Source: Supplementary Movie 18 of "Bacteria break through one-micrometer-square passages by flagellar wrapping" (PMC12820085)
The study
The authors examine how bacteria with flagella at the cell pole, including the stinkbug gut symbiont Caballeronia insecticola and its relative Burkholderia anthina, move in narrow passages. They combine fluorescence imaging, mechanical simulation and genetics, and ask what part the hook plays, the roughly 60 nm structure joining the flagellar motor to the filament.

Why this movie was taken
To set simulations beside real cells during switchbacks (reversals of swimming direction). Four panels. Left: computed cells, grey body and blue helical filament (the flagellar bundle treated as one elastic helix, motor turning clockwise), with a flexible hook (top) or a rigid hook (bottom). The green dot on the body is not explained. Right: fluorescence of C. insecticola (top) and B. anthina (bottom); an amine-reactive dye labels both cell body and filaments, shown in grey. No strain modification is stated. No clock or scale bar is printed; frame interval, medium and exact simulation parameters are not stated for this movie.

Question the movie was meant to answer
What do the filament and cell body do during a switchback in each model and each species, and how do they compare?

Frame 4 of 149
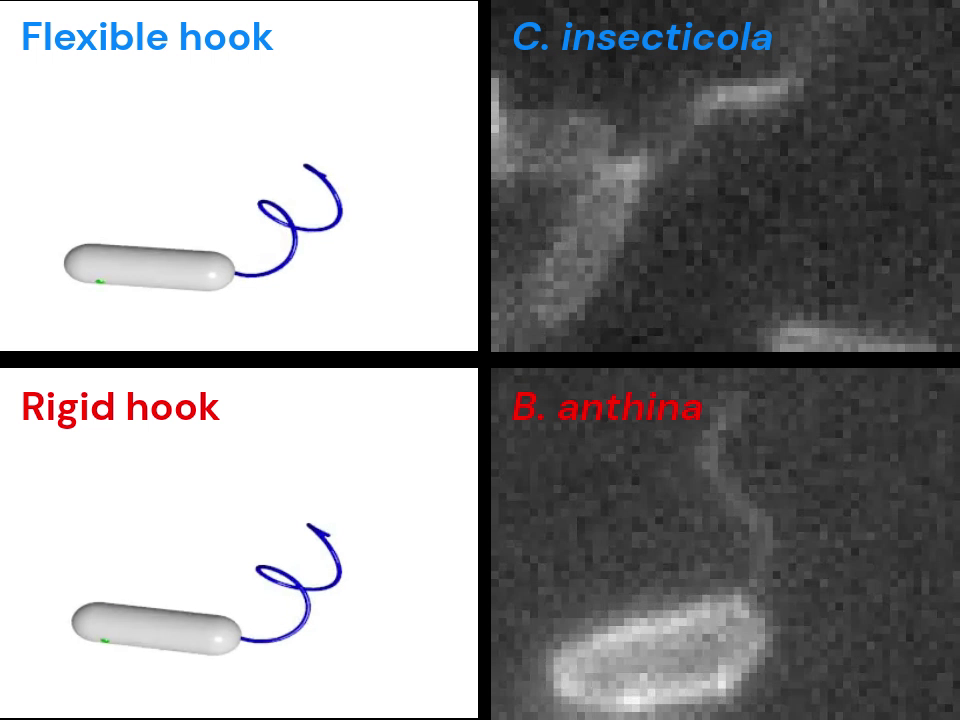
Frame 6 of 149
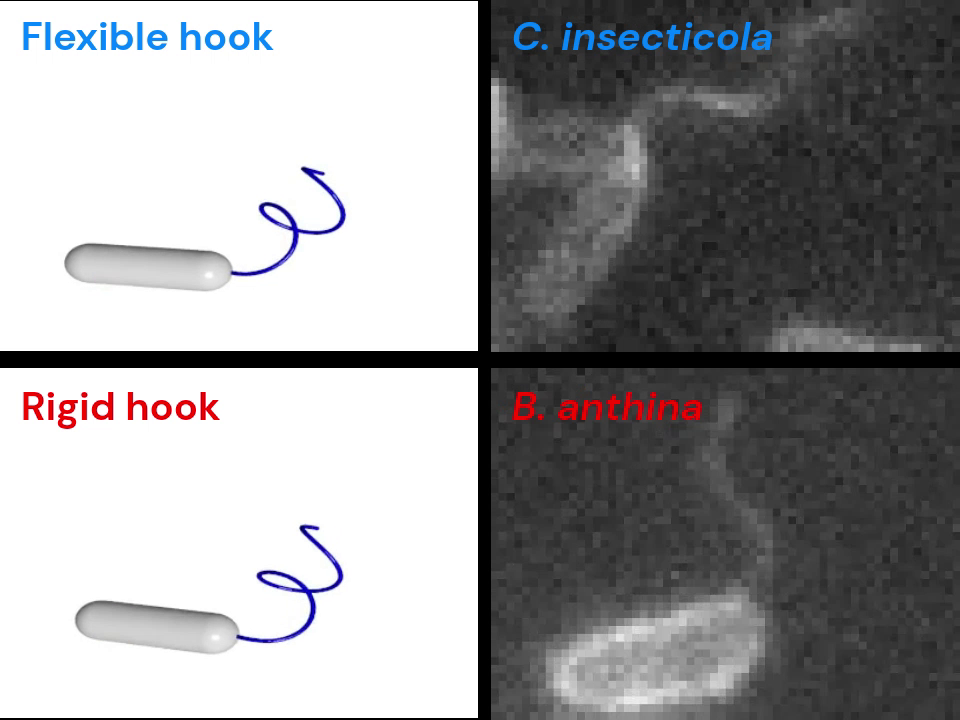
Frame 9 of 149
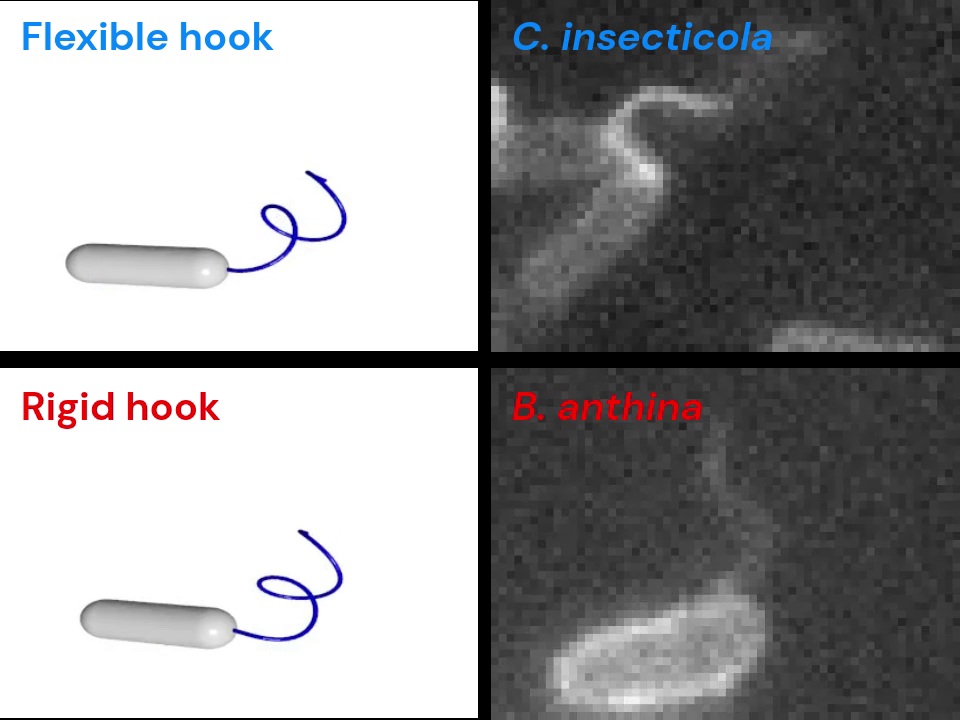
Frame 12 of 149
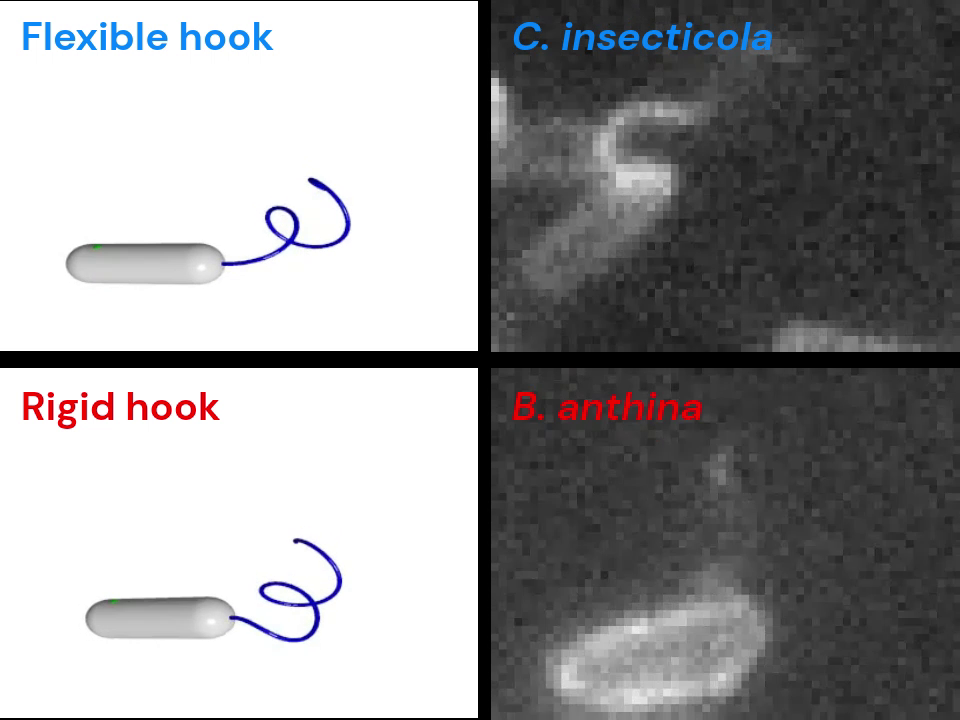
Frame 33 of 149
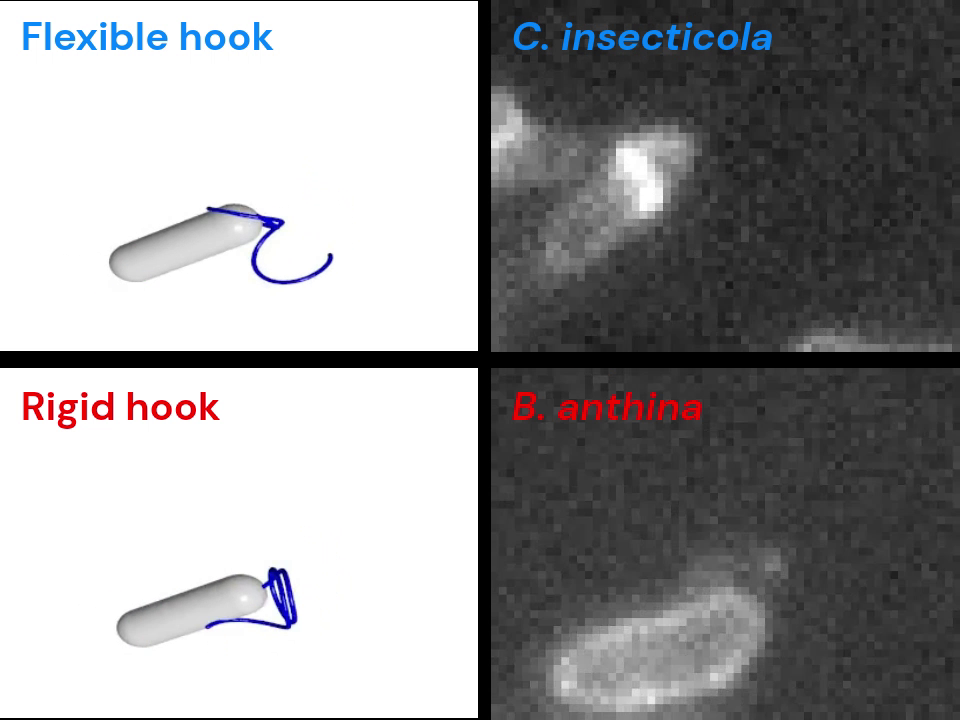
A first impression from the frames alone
The wrap may pass through a compact polar coil that pauses before spreading. By about frame 22 the bundle no longer projects and its stain is packed into a bright mass or short oblique bands near the pole. It stays in the front part of the body through frame 38, then opens into a zigzag by frame 43. The flexible-hook model does something different: its base folds over while the outer helix still projects (frames 30-38). In these frames the real cell looks briefly like the rigid-hook model, which stacks its turns beside the pole, except that the real coil then escapes along the body. Inference: stacked coil and wrap may be successive states of one process, with hook or filament mechanics setting whether the coil can slip over the pole. The B. anthina outcome would then be an arrested intermediate rather than a separate mode.

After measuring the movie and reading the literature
Flagella bunch on the body before fully wrapping
In both reversing cells of this bacterium that could be measured, the flagella first gather around the front of the body and then reach further back, as they do in the authors' flexible-hook simulation.

No pause separate from rotation was found (0 of 3 events), and the number of stacked turns could not be tested. What is seen is narrower: in 2 of 2 C. insecticola switchbacks measured, the bundle lies compactly on the front of the body before reaching further back. One P. norimbergensis cell also bunches but extends only to about 1.5 um by its 35th frame.

The movie's cell also appears in Movie S9, which has a clock. Frames 17-43 last about 85 ms. The compact light is not a coil beside the pole. Its rear edge is 1.2 um along the body at S9 frame 69 and 1.3-1.5 um by frames 72-76, and a tail still projects for part of that time. The edge reaches 2.0 um at frame 86 and 2.4 um at frame 100. It steps back at frames 79-82, which looks like a pause, but equal or larger steps recur once the cell is wrapped and in the second cell. They fit a turning helix seen from the side.

Brightness gives mixed evidence for stacked turns. In the main cell the peak is 141-150 while compact and 84-99 once well spread, yet still 141-149 at frames 89-91. The other two events show no early peak. Pixels clip, and body and filament share one dye.

The contrast with the models does not hold. The models have no stated time scale, so frames cannot be paired. By stage, the flexible-hook model gathers turns on the body at frames 45-51 and spreads them by 54-60. S15 does the same, S16 stays gathered, and S17 remains a ring at or beyond the pole. The real compact stage is unlike S17. Its position alone does not separate S15 from S16; the later spread in C. insecticola does.

The idea that B. anthina is an arrested intermediate is partly in the paper, which calls it 'incomplete flagellar wrapping' and says a stiff-hook filament 'folds before completely wrapping'. S16 suits that reading better than S17, which the authors match to B. anthina. I did not measure B. anthina.

Figs. 4a and S6a already picture the compact mass. Park et al. had shown that hook stiffness and torque switch wrapping. Only the measured front position is added. The cause, hook, torque or stickiness, is untested here. Filament-only imaging of many reversals in native and swapped-hook strains would test whether hook stiffness sets the length of the stage.

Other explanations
1. Ring beside the pole like S17, which then escapes along the body (first reader). For: bright blob at main frames 19-24 and 30-32; strands at pole and body overlap in projection. Against: the light extends 1.3-1.5 um along the body at S9 frames 72-76, where S17's mean position is at or beyond the pole. About 0.06.

2. Turns laid one at a time, with no stacked state; the blob is a viewing phase. For: bands sweep rearward with rotation, the blob at frame 30 falls between two-band views at 27-29 and 42, peak brightness does not drop after the compact stage in 2 of 3 events. Against: main-cell peak falls from 141-150 to 84-99 once spread; flexible model shows gathered turns. About 0.18.

3. Display artefact. Duplicates only repeat whole images; clipping flattens peaks, and can shift half-maximum edges slightly, but the band is visible by eye in S9 too. About 0.01.

Separate question: B. anthina as an arrested intermediate. For: S16 arrests on the body and the authors call B. anthina incomplete wrapping. Against: the authors match B. anthina to S17, which closes into a ring beside the pole early. Untested in real cells here. About 0.25.

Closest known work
PMC12820085 (source, opened): pictures the stage and simulates complete, incomplete and ring outcomes. Left over: the time course of the band along the body.

PMC9021275 (Park et al. 2022, opened by passages), nearest outside paper: simulated polar flagellum in which hook bending modulus and motor torque set wrapping versus pull, and overwhirling versus push. Same: hook mechanics decide the outcome. Differs: no compact intermediate or filament stickiness in the passages read.

PMC6158295 (H. suis 2018, opened by passages): extended-to-wrapped transition filmed at 343 fps with the tuft staying bundled; summarises Kuhn et al.'s instability model. Differs: species, phase contrast, no axial time course in passages read.

PMC5711944 (Hintsche et al. 2017, search abstract only): P. putida bundle pushes, pulls or coils round the body. PMC6299084 (S. putrefaciens flagellins, search abstract only): filament make-up affects motility. From memory only, unopened: earlier work on wrapping in C. insecticola (the source's ref. 13).

Left as new: only the measured front position in three events.

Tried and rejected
Thresholding the main-movie cell merged it with neighbours; area series discarded. P. oxalativorans and C. megalochromosomata in S9 were viewed, with no clean unwrapped-to-wrapped event in the frames shown. B. anthina was not profiled because its filament shows as a few dim dots, so the negative control is missing. Frame-for-frame comparison of model and cell was rejected: no stated model time scale. Simulation positions before about frame 31 were dropped because the measured body length jumps between frames. The step-back at S9 frames 79-82 was first taken as a possible pause and then rejected because the same steps recur in wrapped cells. Half-maximum band width was rejected as evidence of compactness because similar widths recur later (0.83 um at frame 111, against 0.65-0.82 at 81-84). Movies S10, S12 and S19 were not opened.

